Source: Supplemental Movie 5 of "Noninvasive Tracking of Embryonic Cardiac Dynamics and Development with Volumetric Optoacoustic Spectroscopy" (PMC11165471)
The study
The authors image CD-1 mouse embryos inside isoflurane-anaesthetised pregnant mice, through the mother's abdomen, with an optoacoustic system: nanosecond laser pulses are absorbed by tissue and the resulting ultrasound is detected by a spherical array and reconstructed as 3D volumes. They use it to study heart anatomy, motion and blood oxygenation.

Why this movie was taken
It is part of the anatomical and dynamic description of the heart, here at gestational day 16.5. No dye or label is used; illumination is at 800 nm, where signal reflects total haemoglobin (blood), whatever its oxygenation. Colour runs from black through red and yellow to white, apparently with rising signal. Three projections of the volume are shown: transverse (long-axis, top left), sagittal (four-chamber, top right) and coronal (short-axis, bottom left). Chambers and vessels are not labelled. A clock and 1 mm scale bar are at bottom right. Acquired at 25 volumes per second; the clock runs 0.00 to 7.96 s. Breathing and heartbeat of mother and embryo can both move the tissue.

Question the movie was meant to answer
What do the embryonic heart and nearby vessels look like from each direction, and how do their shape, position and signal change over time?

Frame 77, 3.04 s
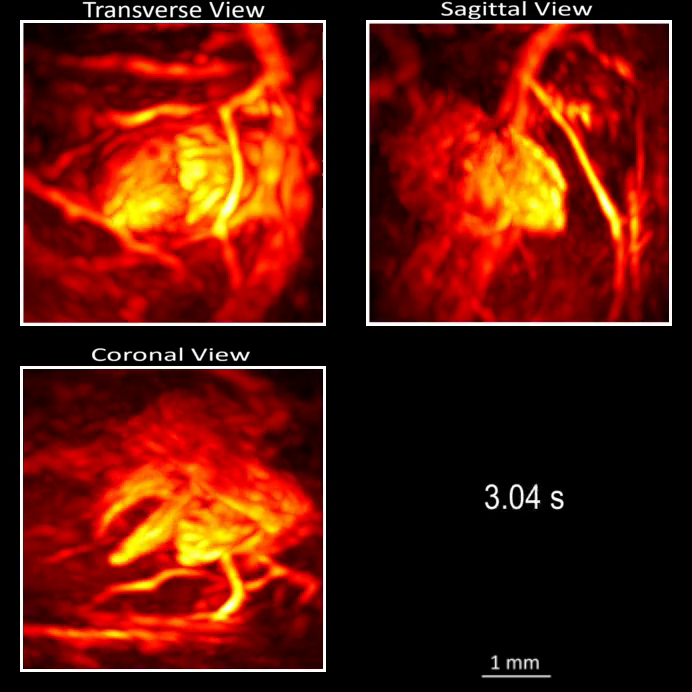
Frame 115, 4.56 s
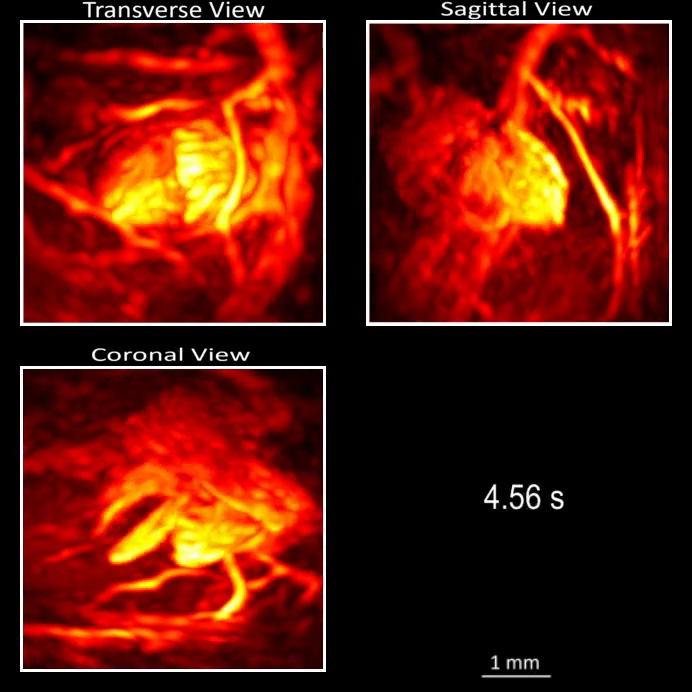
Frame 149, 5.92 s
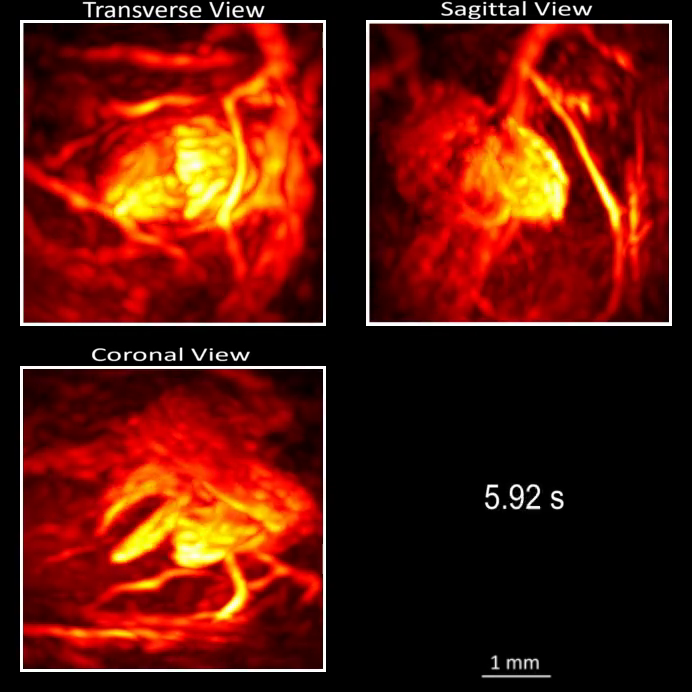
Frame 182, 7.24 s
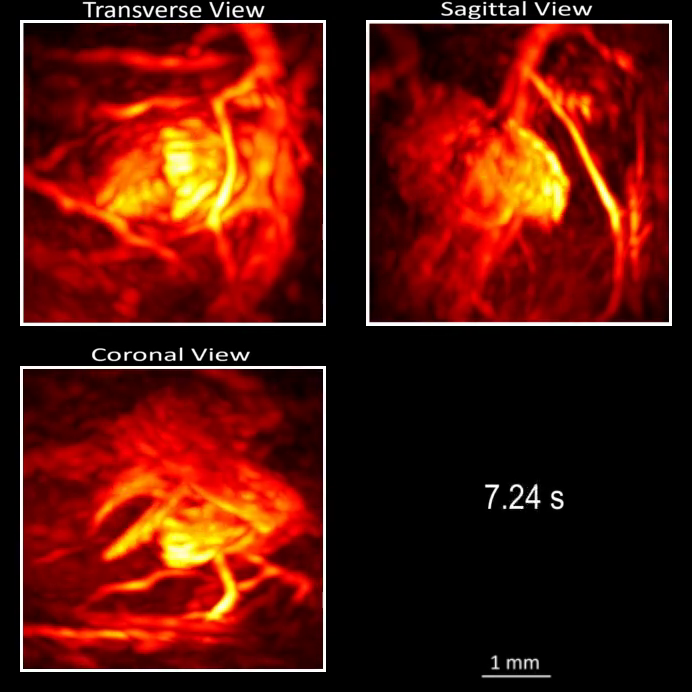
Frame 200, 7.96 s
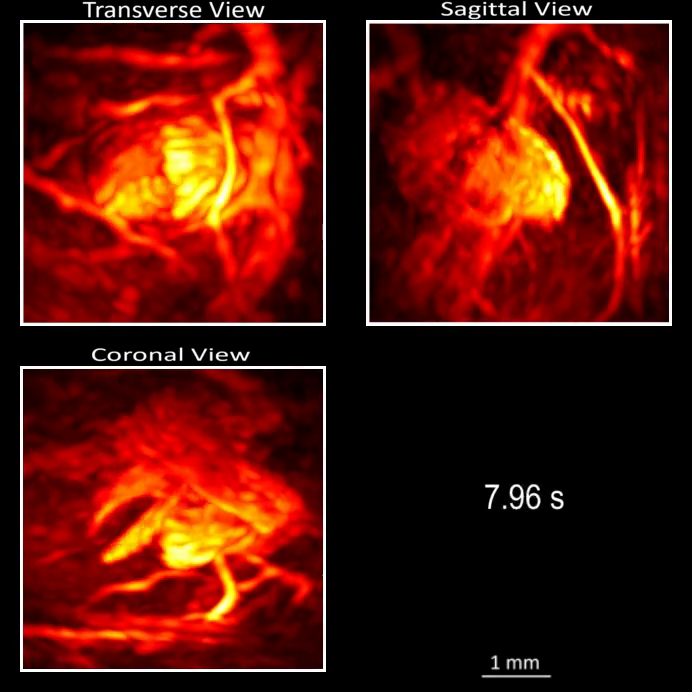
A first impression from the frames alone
Ventricle widens after a pause and before the atrium visibly loses blood. The notes record a thin ventricle at 5.48-5.56 s, nearly doubled width by 5.60 s while the atrium is only starting to dim, and full width by 5.64-5.68 s. Similar early gains appear at 0.08, 6.96 and 7.64 s. A pause followed by one continuous surge is not the obvious pattern of early suction filling. Other fetal mice show inflow dominated by atrial contraction (PMC3951091). Possible explanations are atrial contraction before the loss shows in projection, venous blood passing through an atrium used as a conduit, or passive filling delayed by stiff muscle.

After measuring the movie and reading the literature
Fetal mouse ventricle fills in two steps
In one mouse fetus the body of the ventricle, though not clearly its tip, starts to widen about 35 milliseconds before the atrium visibly shrinks, which fits ordinary early-then-atrial filling and is already described in the source paper.

The tests this claim most needs, blood flow, valve opening and 3D chamber volume, cannot be run on projections. The second-view test that could be run came out mixed: at the ventricular apex in the sagittal view the lead over the atrium is near zero against two of three atrial measures. What follows is therefore limited to the ventricular body in the coronal view of one embryo.

At 40 ms per volume a beat gets only eight or nine samples. The heart is regular, with a period of 343 ms, so sorting frames by phase gives a finer average beat. Maternal motion was registered out for edges and areas, and breaths were dropped.

There, the lead is seen. Just before the atrium empties, ventricular width is above its plateau in 10 of 10 frames from 10 beats, and the far ventricle agrees in 10 of 10; the atrium is clearly reduced in 0 of 10 in any view. The apex is raised in only 5 of 10, and the coronal atrial signal is slightly low in 7 of 10. Coronal onset lags are 31-50 ms.

The description needs correcting. The pause is a slow creep (1.9% per 10 ms), and the surge is two steps, 9.0% then 19.4%, the second coinciding with atrial emptying. The headline frame 141 lies in the second step, when the coronal atrium has already lost about a quarter; the 0.08 s frame is cleaner.

The likeliest reading is ordinary filling: early inflow on relaxation, then a stronger atrial push. Doppler in fetal mice shows both waves, E/A 0.44 at 17.5 dpc. The contrast drawn with early filling is thus not supported. Cause remains inferred: with the apex lagging, the body of the ventricle may simply be changing shape, and blood may leave the atrium unseen in depth. A conduit atrium is possible, not shown. Nothing bears on stiffness.

It was not replicated. The one testable panel, GD 16.5 in Movie 3, gave lag intervals spanning zero, with some atrial areas falling early, and may be the same embryo.

The source paper already tells this story: Note S1, Figure S2 and the Figure 3F bar graph, with about 80 ms of ventricular expansion before atrial contraction. Figure 3E shows no obvious lead. What is left as new is a phase-sorted lag and two rates in one fetus. Segmenting the raw 3D volumes would decide between inflow and shape change.

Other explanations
1. Isovolumic or regional shape change: the ventricular body rounds before the valve opens. For: little early apex motion. Against: width and projected area of near and far ventricles all rise by a third or more (near about 0.35, far about 0.5 of range), but projected area is not volume. About 0.25 as main cause.
2. Atrial contraction alone, its loss hidden in projection. For: MIPs hide loss in depth; coronal atrial sum below plateau mean in 7 of 10. Against: 0 of 10 beyond 2 SD in three views, and two distinct ventricular rates. About 0.1 as main cause, more as a contributor.
3. Filling delayed by abnormally stiff muscle. No evidence either way; no pressure or comparison embryo. About 0.05.
4. Breathing, maternal heartbeat or 40 ms sampling. The 'single surge' is a sampling artefact; the coronal lead survives registration, breath exclusion and beat bootstrap. About 0.05.
Overlapping, so not meant to sum to one.

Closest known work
PMC11165471 (source, opened): same order, qualitatively. New here: only the sub-frame lag and two rates, in one embryo.
PMC3951091 (opened): nearest independent paper; Doppler in isoflurane-sedated mice, E and dominant A waves at 12.5, 14.5, 17.5 dpc, E/A 0.16 to 0.44. Same two-stage filling; measures velocity, not chamber size; other ages and strain.
PMC5709407 (opened): mouse-embryo vector-flow ultrasound; late-diastolic liver pulse possibly atrial; no chamber lag in the passages read.
PMC8488566 (title and abstract only): adult left atrial conduit, defined from minimum ventricular volume to just before atrial contraction.

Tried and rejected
Sagittal apex edge as a second-view test of the lead: lead near zero against two of three atrial measures, raised in 5 of 10 frames. Movie 3 GD 16.5 lag: inconclusive, partly adverse. Movie 3 other ages: no clean phase. Whole-heart MIP sum and far-atrium signal: too noisy, not volume; far-atrium signal drifts down from about phase 0.15, before the ventricular kink, which would fit some early atrial loss. Transverse and sagittal ventricle area: atrial contamination, wide kink intervals. First registration call failed and was redone. Searches 26, 27, 30, 31 returned mainly adult studies.

